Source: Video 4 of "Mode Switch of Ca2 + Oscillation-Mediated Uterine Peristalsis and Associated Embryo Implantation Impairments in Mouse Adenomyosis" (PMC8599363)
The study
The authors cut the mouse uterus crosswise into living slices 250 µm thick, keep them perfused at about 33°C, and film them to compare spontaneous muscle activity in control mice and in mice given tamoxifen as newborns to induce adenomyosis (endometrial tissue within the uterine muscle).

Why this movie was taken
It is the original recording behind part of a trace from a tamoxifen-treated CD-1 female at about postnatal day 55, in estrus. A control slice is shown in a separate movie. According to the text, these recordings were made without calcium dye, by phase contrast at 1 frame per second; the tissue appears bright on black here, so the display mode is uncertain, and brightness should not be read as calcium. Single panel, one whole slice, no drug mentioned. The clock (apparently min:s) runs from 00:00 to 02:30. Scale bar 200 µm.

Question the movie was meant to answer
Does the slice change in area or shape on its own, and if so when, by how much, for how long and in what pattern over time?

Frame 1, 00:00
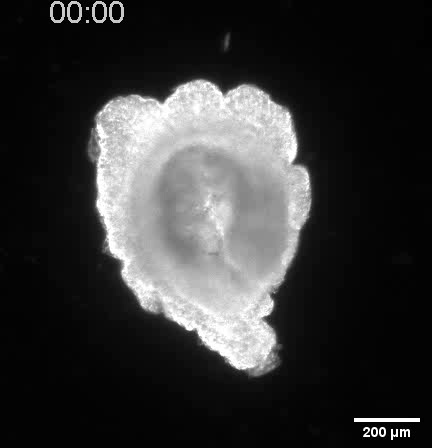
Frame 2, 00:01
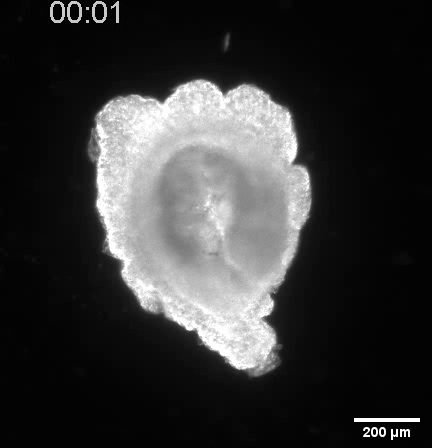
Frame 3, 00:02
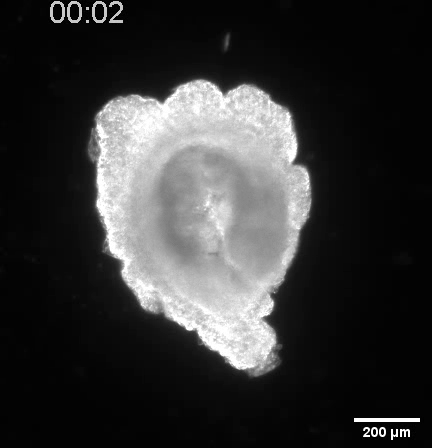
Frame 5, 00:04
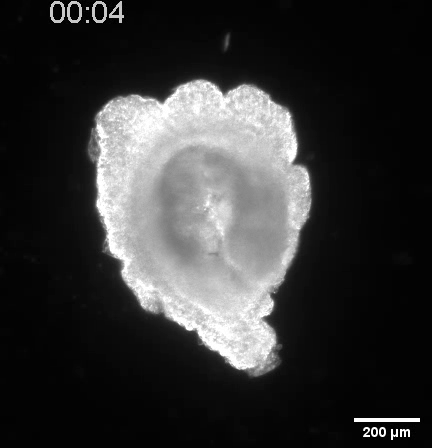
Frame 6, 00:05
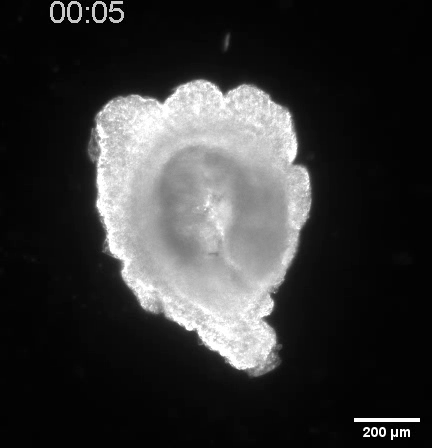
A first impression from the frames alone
The bulging flank coincides with a sector where the circular band looks thin or absent. Seen: at rest a smooth bright band separates the endometrium from the lobed rim around most of the wall, but beside the extension the darker inner tissue reaches almost directly to a rim about 35 µm thick. This same sector moves outward as the opposite wall moves inward, and its rim thickens to about 80 µm. A deep notch lies where the inward-moving lobes meet the outward-moving flank, like a boundary between two mechanical domains. Inference: a locally weak or interrupted circular layer would yield when the rest of the ring squeezes, while longitudinal bundles or out-of-plane muscle thicken the rim. Disruption of the inner muscle is a feature of adenomyosis, so this could be a functional sign of it, but oblique cutting, depth or light scatter could hide the band.

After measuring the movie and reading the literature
Bulging uterine flank, in a probably mislabelled control slice
One thin-rimmed side of this mouse uterus slice really moves outward whenever the rest of the ring squeezes, but the movie's area trace matches the paper's untreated two-week-old control, so this bulge gives no support for a sign of adenomyosis.

The cause of the bulge is untested: these files contain no histology or calcium for this slice, and 3 of 3 other brightfield slices do not repeat it.

The first reader nevertheless saw something real. At rest the wall beside the pointed extension has a bright rim only 42-47 µm deep, with darker tissue directly beneath, whereas brightness declines over 150-250 µm elsewhere. At frame 52 the top and left wall has moved in by 65-86 µm. The flank has moved out by up to 64 µm and its rim has thickened to 77-95 µm. The extension stays fixed and the rest period is still, so this is not drift. The bulge follows each of the 11 squeezes of one burst (correlation with area -0.91).

The proposed meaning fails because the slice is almost certainly not what the label says. The movie shows one burst with eleven troughs and a 14-15% loss of area. The figure assigned to it, 5B, shows short spikes of a few percent. All eleven troughs instead line up with the inset of Figure 7A, the day-14 vehicle control, to within 0.37 frame, with onset at frame 31. The three other area movies fit the same shift by one place: 5A, 5B and 7B appear in files Video_2, Video_3 and Video_5. Some details fit less well. The figure window is shorter than the movie, a small step before onset is almost absent in my trace, and my amplitudes for files Video_3 and Video_5 are smaller than those plotted. The timing patterns still leave little doubt. A control slice cannot show a sign of adenomyosis, and the paper describes intact circular muscle in such controls.

What remains is a mechanical curiosity in one slice. The likeliest account, by inference, is that an uneven ring pushes soft contents toward its thin-rimmed side, which also rolls out of plane. The evidence that this side stretches is mixed: its outer arc lengthens by 5% but its chord shortens by 2%, with an unstable landmark. Active contraction of the flank is not excluded. Dark or dim sectors beside the extension appear by eye in files Video_2 and Video_6, without a comparable bulge in file Video_2.

The paper plots only whole-slice area, and four limited searches found no report of this regional motion. The useful result is the file mix-up.

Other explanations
1. Local disruption of circular muscle by adenomyosis (first reader).
For: histology of treated mice in the paper shows disrupted circular muscle.
Against: trace identity makes this the vehicle control, where the paper describes an intact ring. The 2 of 2 slices matched to treated traces show at most 13 µm outward motion. About 3%.

2. Active contraction of longitudinal or out-of-plane muscle in the flank.
For: the rim thickens by about 60-125% in phase with each squeeze, and the notch-to-base chord shortens by 2%.
Against: the outer arc does not shorten (453 to 474 µm), though with an uncertain landmark. Not excluded. About 20%.

3. Mainly optical or out-of-plane: tilt or rolling of an obliquely cut 250 µm slice, with the band hidden by depth or scatter.
For: the centre blurs during contraction and a new bright face appears at the flank.
Against: in-plane edge motion of about 60 µm is real. It overlaps with the preferred account; as the main cause about 17%.

4. Stage drift or splice.
Against: the extension stays fixed, rest is still, motion is graded and reversible. Excluded.

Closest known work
- PMC8599363 (source, opened): nearest. Same burst as Fig 7A, with whole-slice area and histological disruption in treated mice. What is left as new is only the outward motion of one sector in one control slice.
- PMC7237439 (opened, passages): three-dimensional mouse myometrium with a mesh-like layer joining the muscle coats. Normal architecture; nothing on a thin flank or on motion in the passages seen.
- PMC11180618 (not opened, abstract only): contractions of both muscle coats in the intact mouse uterus; motion but not slice sectors.
- PMC4503816 (not opened, abstract only): human myometrial slices, calcium and single-cell mechanics, no ring geometry.
Four searches of titles and abstracts found no report of outward motion beside the mesometrium; this is a limited search.

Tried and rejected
- Automatic template tracking of landmarks drifted and froze: the sub-notch did not return although the tissue did.
- Half-height rim rule on the ring side was erratic; no thickness ratio claimed.
- The first multi-movie area script returned nothing; rerun at half resolution.
- Single-sector values of -475 µm (file Video_5) and -210 to -263 µm (file Video_2, 165°) are probably ray or mask breaks and were ignored.
- Flank stretch as evidence of yielding: arc, chord and by-eye length disagree, so the claim was dropped.
- Match to Fig 5A: that inset and file Video_2 have seven troughs, against eleven here.

